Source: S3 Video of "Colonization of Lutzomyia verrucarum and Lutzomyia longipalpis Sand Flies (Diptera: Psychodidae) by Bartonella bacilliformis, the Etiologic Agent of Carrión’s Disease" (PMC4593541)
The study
B. bacilliformis, the bacterium that causes Carrión's disease, is thought to be carried by some sand fly species and not others. The authors feed human blood mixed with GFP-labelled bacteria to L. verrucarum (considered a vector) and L. longipalpis (considered a non-vector), then dissect flies over 14 days and look for the bacteria by fluorescence microscopy.

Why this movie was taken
It is one of three videos of the gut contents, and shows the abdominal midgut of L. verrucarum 48 h after the infected blood meal. The bacteria (strain San Pedro) carry a GFP plasmid and were kept with the red cells for 16 h before feeding. The dissected gut lies in PBS under a coverslip. There is one panel, in the green fluorescence channel, 636 by 480 pixels, 336 frames. No clock, scale bar or label is visible; frame interval and magnification are not stated for this video.

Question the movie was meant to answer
At 48 h after the meal, what do the bacteria in the midgut look like, how abundant are they, and how do they behave?

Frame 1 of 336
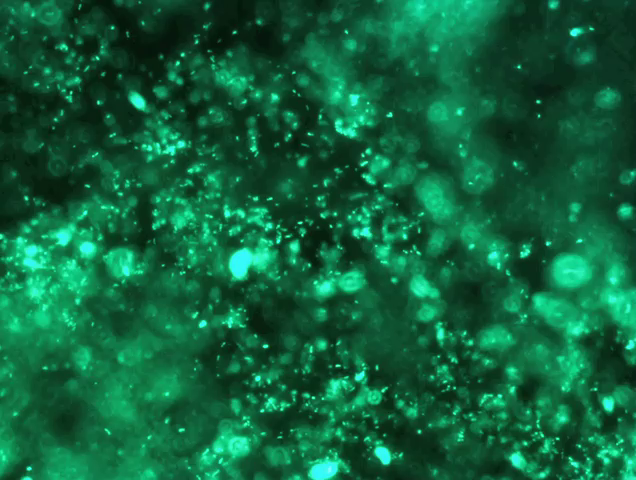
The abdominal midgut of *L. verrucarum* is two days into digesting a blood meal and still holds abundant GFP-bearing *B. bacilliformis*. Short, bright rods lie singly and in dense patches among larger rounded bodies, with few in some neighbouring regions.

In sand flies generally, the midgut epithelium secretes proteases and wraps the blood in a chitin-containing peritrophic matrix. In most *Phlebotomus* species studied the matrix disintegrates before the residue is excreted, whereas in *Sergentomyia schwetzi* it lasts until defecation (PMC5902042). An ingested bacterium must survive the enzymes and avoid leaving with the waste. *B. bacilliformis* is a small rod with flagella at one pole that can invade red cells (PMC6434794), and the 16 h of contact before feeding gave it that chance. The movie asks whether it persists here, in what form, and whether it moves.

The compact rods suggest many bacteria keep intact envelopes holding their GFP, although stable GFP does not prove viability. The patches could be microcolonies, bacteria stuck to clot or cell debris, or contents released from red cells. The hazy, ring-like bodies are probably altered blood cells or gut debris, partly autofluorescent; the brightest ovals could be packed bacteria or autofluorescent material. Neither the matrix nor the gut wall can be identified, and one frame cannot show motility or growth.

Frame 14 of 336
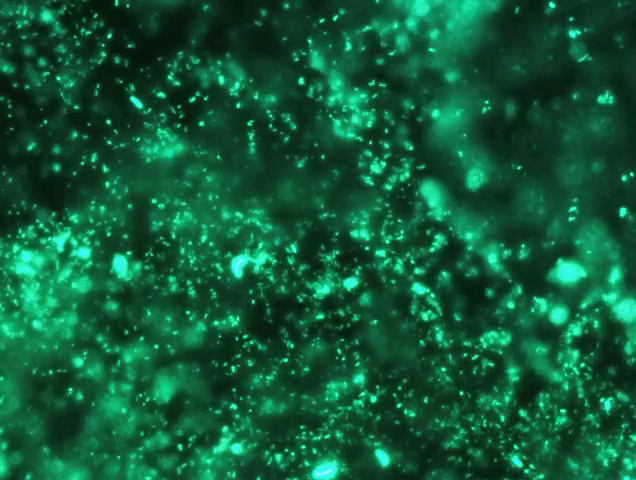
*B. bacilliformis* fills the gut contents through their depth rather than lying in one sparse layer. Rods and patches over most of the field hold their places through most of the interval. Bacteria then appear abruptly across regions that had looked hazy and nearly empty, too suddenly and too widely for growth or swimming, so a change of focal plane has exposed another layer.

This corrects the first note: several ring-like bodies sharpen into compact, bright objects, so their rings were largely defocus and not evidence of altered blood cells. Some resolve into small groups of rods, while the large bright oval near the centre becomes a curved body that could be packed bacteria or autofluorescent debris.

The dense patch at the left edge does not hold quite still: its bacteria slide together toward the lower left by nearly a rod length, while those on the right barely move, so part of the meal is slowly flowing. Before the focus change, the rods show no clear swimming. Probably many are held in viscous, partly digested blood or stuck to debris. Motility cannot be judged across the focus change itself.

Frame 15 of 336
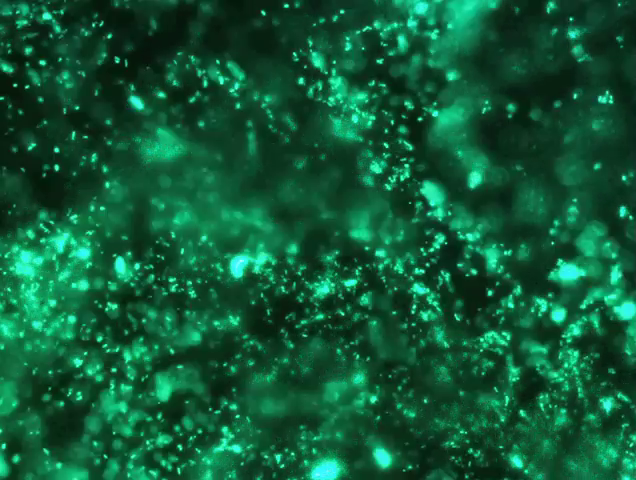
Individual *B. bacilliformis* and their aggregates continue to come into view at different depths of the digesting meal, with no sign that the population itself has changed. Within one frame step, rods fade into haze across the central band and lower part of the field while others sharpen at the left and along the debris right of centre. Such opposite changes fit another small focus shift through uneven contents, not bacterial death, growth or migration.

Right of centre, haze resolves into clustered rods, and the brightest large body now shows small projections at its edge. These are probably bacteria attached to, or packed around, a core of clot or debris, though the core's identity is unknown. The larger clumps keep their positions relative to one another, but one step is too short to show the slow creep at the left edge. Single rods cannot be followed across the shift, so swimming remains untested here.

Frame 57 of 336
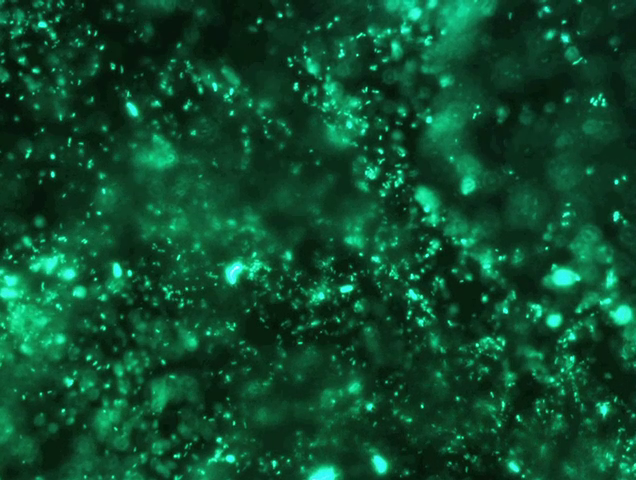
Most recognisable *B. bacilliformis* groups stay where they were in the digested meal, which suggests bacteria held in a semi-solid mass rather than swimming freely. The focal plane leaves this layer, exposing other rods deeper or shallower in the contents, then returns close to it. The compact cluster of rods right of centre and the tiny group near the upper right edge then reappear in much the same arrangements.

The mass is not rigid, however. The dense patch at the left edge creeps steadily toward the lower left, by about three rod lengths over the interval, while groups on the right shift by less than one. The speed falls off smoothly toward the centre, so the contents shear like a soft paste and carry their bacteria along. Pressure or fluid under the coverslip could drive this; gut muscle is not visible.

Clot remnants, sticky debris or bacterial adhesion could be holding the rods; the movie cannot separate these. Nor does holding still show that they are dead, since live flagellated cells can be trapped or inactive. The dense left-hand patch looks less full, and focus difference explains this better than loss of bacteria. Individual rods between the clusters cannot all be matched across the focus changes.

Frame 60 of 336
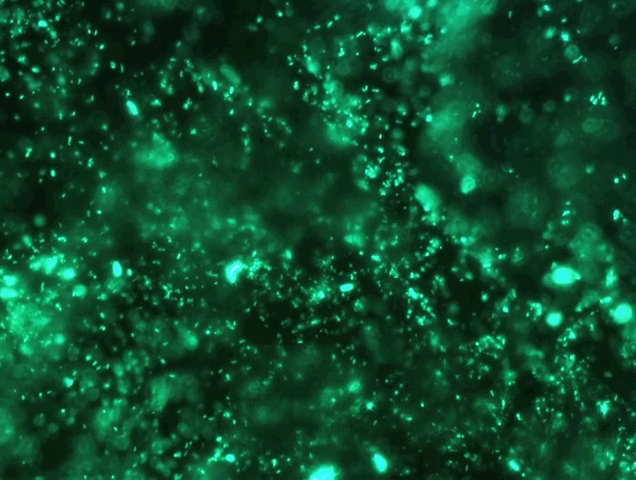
The *B. bacilliformis* population did not visibly change. With focus now steady, the rod groups right of centre, the tiny cluster near the upper right edge and the bead-like row of bacteria at lower right all keep their internal spacing. Nearly everything makes one small shift together, a nudge of the preparation; only the dense lower-left patch differs, lagging behind as its own slow creep continues.

This supports the idea that most bacteria in this layer are held in the digested meal or stuck to its debris. Freely suspended rods would be expected to jitter independently by Brownian motion, and swimmers to leave their neighbours, but neither is evident. The contrast with the study's 24 h films is strong: there some rods draw curved streaks within single frames and many others visibly jitter from frame to frame. The test here is short, only three frame steps of unknown duration, so slow or intermittent movement could be missed, and the stillness says nothing about viability.

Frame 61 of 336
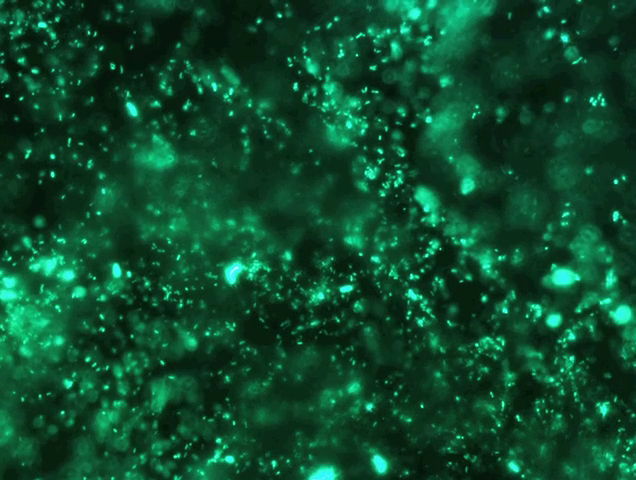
The *B. bacilliformis* population did not visibly change over this single frame step. The rod clusters beside the large bodies, the looped group and the bead-like row at lower right all stay in place relative to one another, which again fits bacteria held by the digested meal or its debris.

The tiny group near the upper right edge keeps its rods in the same arrangement, with the same lengths and orientations. The whole view jumps slightly in this step, and the group moves with it, so nothing here suggests rocking, tethered rotation or flagellar activity. No rod can be seen swimming away from its neighbours. One step cannot exclude slow movement, but a tightly held group is the simplest reading.

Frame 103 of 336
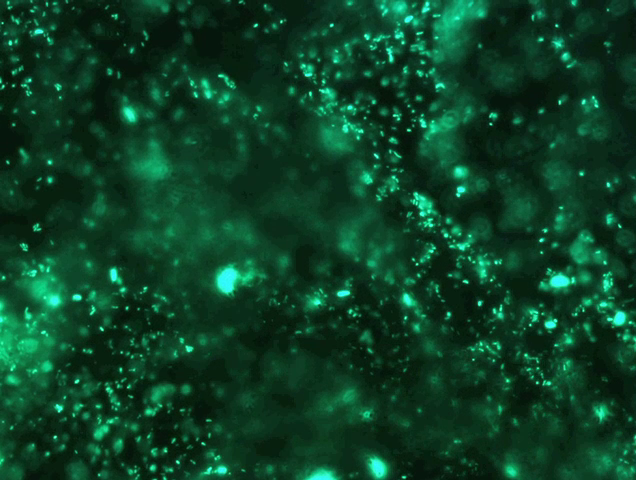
*B. bacilliformis* is packed through successive depths of the digested meal, often as small groups. The focal plane moves gradually through these layers, so rods fade across the lower centre while others sharpen at lower left and right of centre; the population itself need not have changed.

A smooth, hazy mass right of centre resolves into a cluster of separate rods, and a round spot near the left edge becomes a tight group of a few. These could be microcolonies, bacteria stuck together, or the contents of a burst red cell; without division in view, growth cannot be claimed. Together the clusters line a diagonal band from the upper centre, probably along a clot strand or a fold in the contents.

Groups on the right and along the band shift by only about half a rod length. At lower left, by contrast, a wide patch of rods slides toward the lower left by about four rod lengths, fastest at the edge and slower toward the centre. Its rods move in parallel and at matched speeds, so the soft contents are shearing and carrying them; no rod clearly swims. This again favours bacteria held in place within their surroundings, though individual rods passing out of focus cannot be followed.

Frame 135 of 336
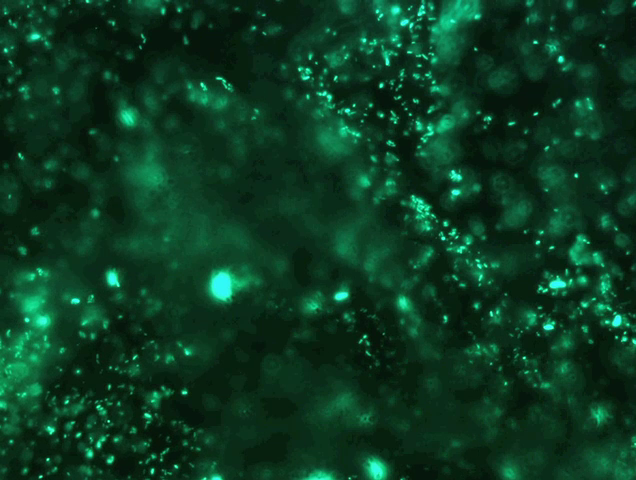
A soft part of the digested meal keeps sliding toward the lower left and carries its *B. bacilliformis* with it. Rods at lower left travel about four rod lengths during the interval, fastest at the edge and progressively slower toward the centre, while those on the right move by about half of one. Small clusters there keep their shape as they travel, so the bacteria themselves are being moved, passively, by contents that shear like a paste.

Focus creeps as well, so rods above the sliding patch blur in place. Lower-left and right-hand rods are sharp while the contents between them stay hazy, so bacteria probably lie at different depths across the meal, perhaps along a clot face or fold, but no such surface is visible.

Above right of centre, a smooth bright spot resolves into a tight group of rods, and a faint patch at lower centre becomes separate rods. Several smooth bodies are therefore probably bacterial aggregates.

The rod groups along the diagonal band keep their sites apart from slight shared drift. No rod clearly swims, consistent with bacteria held by their surroundings, though viability remains untested.

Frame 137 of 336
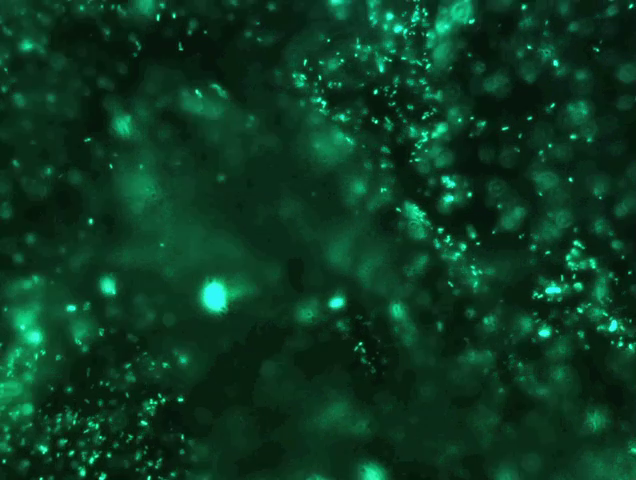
The digested meal slumps and deforms here, carrying its *B. bacilliformis* along passively. Nearly everything moves toward the lower left, mostly in one quick step, during which the lower-left rods smear into parallel streaks before becoming compact again. Swimming cells would scatter in different directions, so the shared direction points to bulk movement.

The displacement is uneven: the dense patch at the left edge moves about three times as far as the aggregates on the right, and keeps creeping as the rest nearly settles. The direction, and the lead taken by the lower left, match the slow creep of the preceding frames, so the quick slide looks like the same yielding of the contents, suddenly sped up. The contents behave like a soft, viscous mass that shears internally, probably nudged through the coverslip or by fluid under it; a contraction of gut muscle is possible, but no wall is visible.

Focus shifts too: a hazy body near the right edge resolves into a looped group of rods, while the cluster right of centre blurs. Groups that remain recognisable hold together, consistent with adhesion or entrapment.

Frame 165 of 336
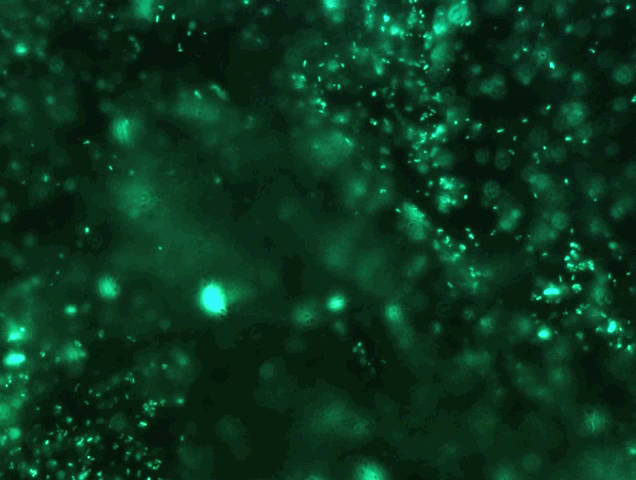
A soft mass of the digested meal at the left edge keeps creeping past its surroundings, taking its *B. bacilliformis* with it. Its brightest body slides toward the lower left at a nearly constant pace, several times farther than the large central oval or the rod clusters on the right. A hazy clump just inside it travels almost as far, yet compact bodies close by barely move, so the contents probably slip past one another at different depths.

The rods at lower left near the edge slide with the mass, by up to about four rod lengths and in parallel, whereas rod clusters a little farther toward the centre hardly advance. The creep is therefore a local flow with a fairly sharp inner border and not slumping of the whole meal. Fluid draining under the coverslip could sustain it; a relaxing clot or gut contraction is less easily judged.

Focus also moves on: two hazy bodies in the creeping mass become compact ovals and the glow below them opens into separate rods, while many lower-left rods fade. That fading is not evidence of bacterial loss. No rod visibly swims against its neighbours, so transport here still looks passive.

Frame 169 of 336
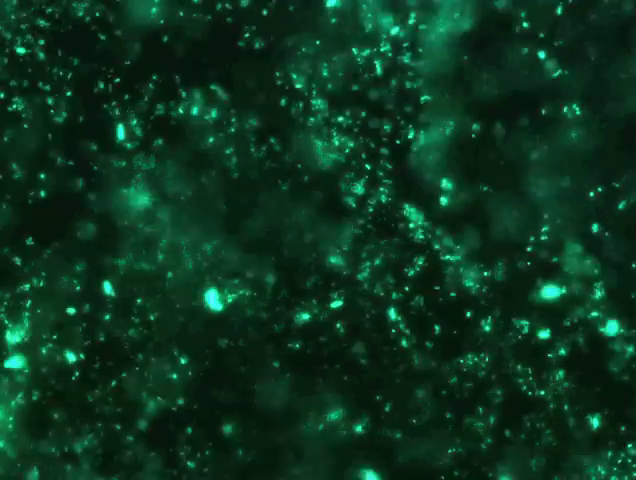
*B. bacilliformis* is also abundant in the middle of the digested meal, where the contents had looked hazy and almost empty. Focus first moves away, swelling the large central oval, then in one step crosses to a layer where rods appear throughout the centre and upper left. The oval again becomes the curved, tailed body seen at frame 14, and two hazy bodies on the left become compact and elongated. Sites barely shift, so this is a new depth, not growth or arrival.

Meanwhile the rods on the right and at lower left, sharp together before, fade. Flanks and centre are thus sharp at different depths, which a single flat or tilted sheet would not explain; a folded or bowed layer, or several overlapping ones, probably fits better.

Between the two steadiest frames, the newly exposed rods keep their spacing, consistent with entrapment or adhesion here too. The creep at the left edge covers little distance in so brief an interval, which does not mean that it has slowed. The test is too brief to exclude slow or occasional swimming.

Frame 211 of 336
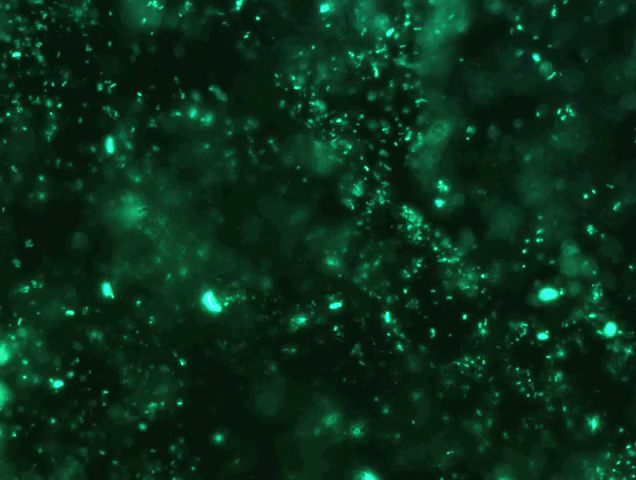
A soft part of the digested meal on the left is still shearing past its surroundings and carrying *B. bacilliformis* aggregates passively. A compact oval there moves toward the lower left at a fairly steady pace, while two brighter bodies beside it slide partly out at the left edge. Nearby bright bodies and a tiny rod group barely shift, so layers still slip locally. The pace is much the same as before, so the flow is not settling. The moving oval also changes orientation, perhaps turning in the shear, though focus may contribute.

Late in the interval focus crosses to another layer and returns. Rods emerge from haze left of centre while compact bodies elsewhere swell into rings, supporting overlapping populated layers. After the return, the diagonal clusters and looped group on the right keep recognisable arrangements with only slight shared drift, favouring adhesion or entrapment. No rod clearly swims away, but brief movements could be missed.

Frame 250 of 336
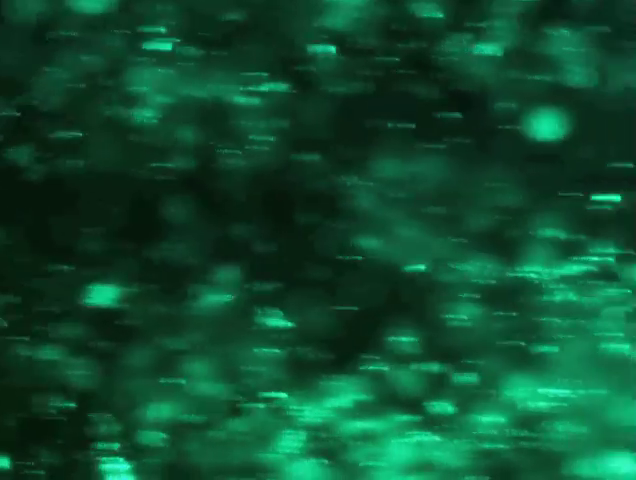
The *B. bacilliformis* population in the first region changes little before the view travels to another part of the midgut contents. Until then, rod clusters along the diagonal band and on the right keep their arrangements, while the compact oval at lower left creeps steadily onward. Local shear therefore persists around bacteria that otherwise seem held in place.

Then every body, sharp or hazy, large or small, smears into parallel streaks of similar length. Swimming or viscous flow would give mixed directions or speeds, so this is almost certainly the stage moving, unlike the uneven slump at frame 137. The stage moves in pulses: the streaks shrink almost to points when it briefly slows, then lengthen again.

At that slowing, the new region shows many compact rods, dots and small groups, crowded on one side beside a dark, poorer gap, so bacteria are not confined to the first site. A large round body and some broad, bright haze are also present; the haze could be denser bacteria at other depths, or autofluorescent digested blood or gut tissue. The slowing is too short to judge motility.

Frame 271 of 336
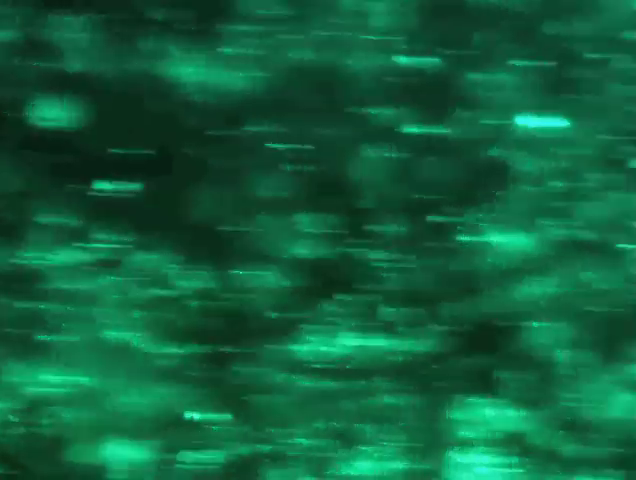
Further along the midgut contents, *B. bacilliformis* is again abundant but unevenly spread. When the stage pauses, the streaks of frame 250 resolve into many short rods, dots and small clusters, crowded in a broad band and sparse in a neighbouring dark pocket. This confirms that streak's compact origin and fits bacteria concentrated in or on remnants of the meal rather than evenly suspended.

Between the two clearest pauses, a large mottled round body, a curved rod group and the dense band all shift by about the same amount and keep their arrangement. Here too most bacteria probably move with material that holds them. The pauses are too brief to exclude a few swimmers.

Part of the earlier haze resolves into bacteria at other depths. The rest, including a pale rounded patch and the mottled body, could be defocused aggregates, digested blood or shed gut cells. Faster travel then carries the view into still hazier, bright contents, where density cannot be compared.

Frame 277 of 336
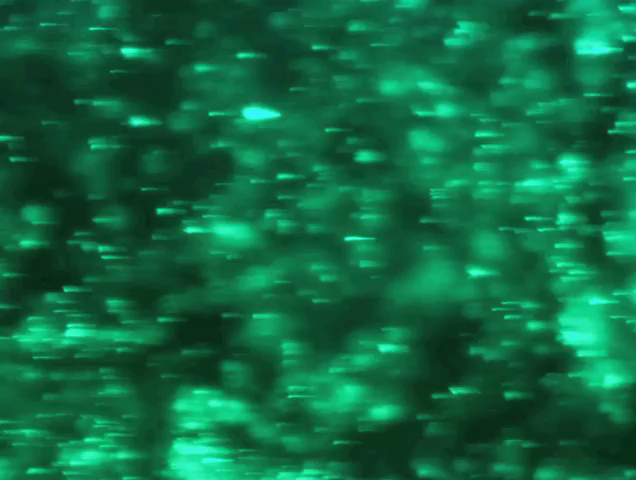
This further stretch of midgut contents also holds abundant *B. bacilliformis*, as scattered short rods and dots and in crowded clumps separated by dark, bacteria-poor gaps. When the stage briefly stops, streaks collapse into compact bodies and the broad bright mass near the bottom resolves into a lobed, curved clump studded with bright points. This revises the last note: much of that haze was motion blur over bacteria, although a pale patch right of centre stays diffuse and could be deeper bacteria, digested blood or shed gut cells.

Travel then resumes, redrawing parallel streaks and bringing another dense mass in at the right edge. The brightest compact aggregate and the lobed clump keep nearly the same spacing throughout, so they move with the preparation. The clumps probably mark bacteria on or within meal remnants, but microcolonies would look similar. The pause is too short to test individual swimming.

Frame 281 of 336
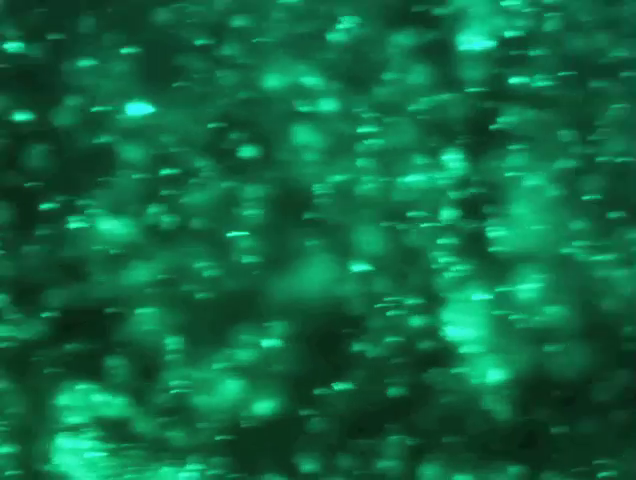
The midgut contents keep the same patchy *B. bacilliformis* population as the stage travels on. A dense mass that was just entering at frame 277 now comes fully into view: an elongated, lobed clump with a column of separate short bodies, probably rods or small groups, stacked above it, and a broad hazy glow alongside. Beyond it, especially toward the lower right, bacteria become sparse. Such dense ridges beside poor gaps fit bacteria gathered on or within meal remnants, though microcolonies remain possible, and the glow could be deeper bacteria or autofluorescent digested blood.

The brightest aggregate, the lobed clump, the new mass and the diffuse pale patch all shift by nearly the same distance, at a steady pace, so no shear is evident between layers here. The streaks bend together in one step and shorten at the end as travel slows, marking stage motion and not elongated or swimming cells. Individual motility remains untested.

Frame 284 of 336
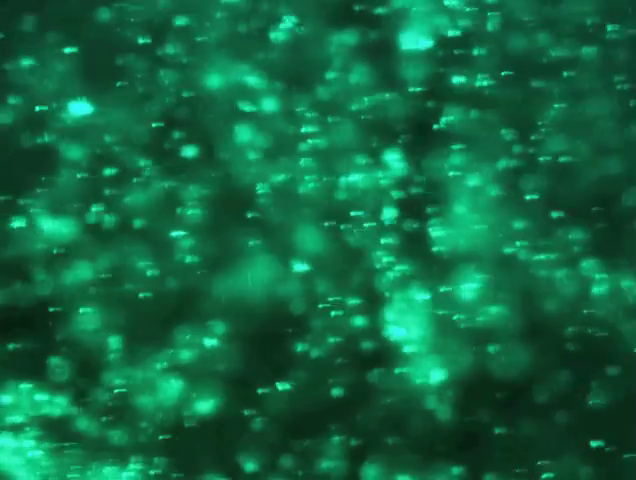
The midgut contents bring no visible change in *B. bacilliformis* behaviour: the same patchy population is carried past as the stage travels on. The brightest aggregate, the lobed clump, the elongated clump and the diffuse pale patch all shift by nearly the same distance, so no shear or independent swimming is evident. Streaks lengthen together in the fastest step and then contract, so the slowing noted at frame 281 was only brief.

As the streaks contract, the column above the elongated clump separates into short rods and dots, and bright points stand out along the clump's margin. Its interior stays smooth, as does the pale patch. Motion blur therefore does not explain all the haze; out-of-focus bacteria, autofluorescent digested blood or gut cells remain possible. Bacteria on the surface of a meal remnant would fit the studded margin, but so would a microcolony partly in focus.

Newly entering contents carry scattered small bodies, becoming sparse toward the lower right, so density still varies locally.

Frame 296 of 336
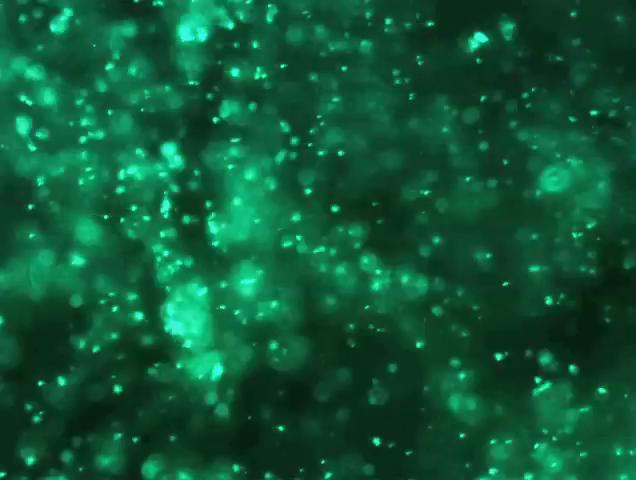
In this second stretch of midgut contents, most *B. bacilliformis* stay put when the stage stops. Across the steady pause, short rods, dots and small groups keep their spacing from near neighbours. A tiny drift is all that moves them, slightly larger toward the lower right, so these contents too yield a little. This is the clearest look yet at this region, and it extends the picture of bacteria held by meal remnants or by one another. No rod clearly swims away, though rapid or brief movements could be missed.

The elongated clump resolves into tightly packed bright points, inside as well as at its edge, so the smooth interior reported at frame 284 was largely motion blur. It is probably a bacterial aggregate, either a microcolony or rods coating debris. The pale patch instead shows faint curved ridges and rings; gut tissue, altered blood cells or overlapping defocused rods could produce these.

Stage travel then carries these bodies together into sparser contents, where scattered rods and a ring-marked body appear, with denser groups toward the lower right. Bacterial density remains patchy.

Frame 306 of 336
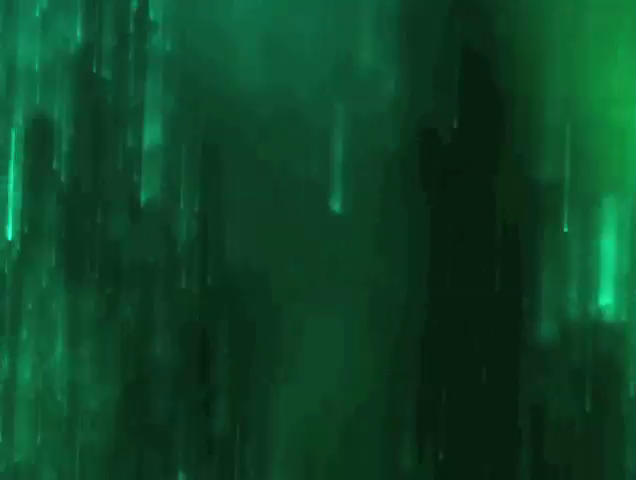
The midgut contents show *B. bacilliformis* thinning out locally rather than ending: when the stage pauses, scattered rods, small groups and a band of rounded bodies remain beside a much poorer zone, with denser groups along its lower side. The ring-marked body and the brightest compact aggregate have shifted by nearly the same distance and kept their spacing, again fitting bacteria carried with the preparation. The ring persists in this sharp view, so motion blur did not create it; an altered blood cell, a gut cell or a defocused aggregate could explain it.

The stage then turns to a new direction, and every body stretches into parallel streaks, longest at first and shorter as travel slows. The view reaches contents with fewer distinct bodies, a dark gap and a broad, smooth glow beyond it. That glow differs in tint from the rods, so it is probably autofluorescent digested blood, gut tissue or cuticle rather than dense GFP-bearing bacteria. Bacterial abundance and motility here cannot be judged until the motion stops.

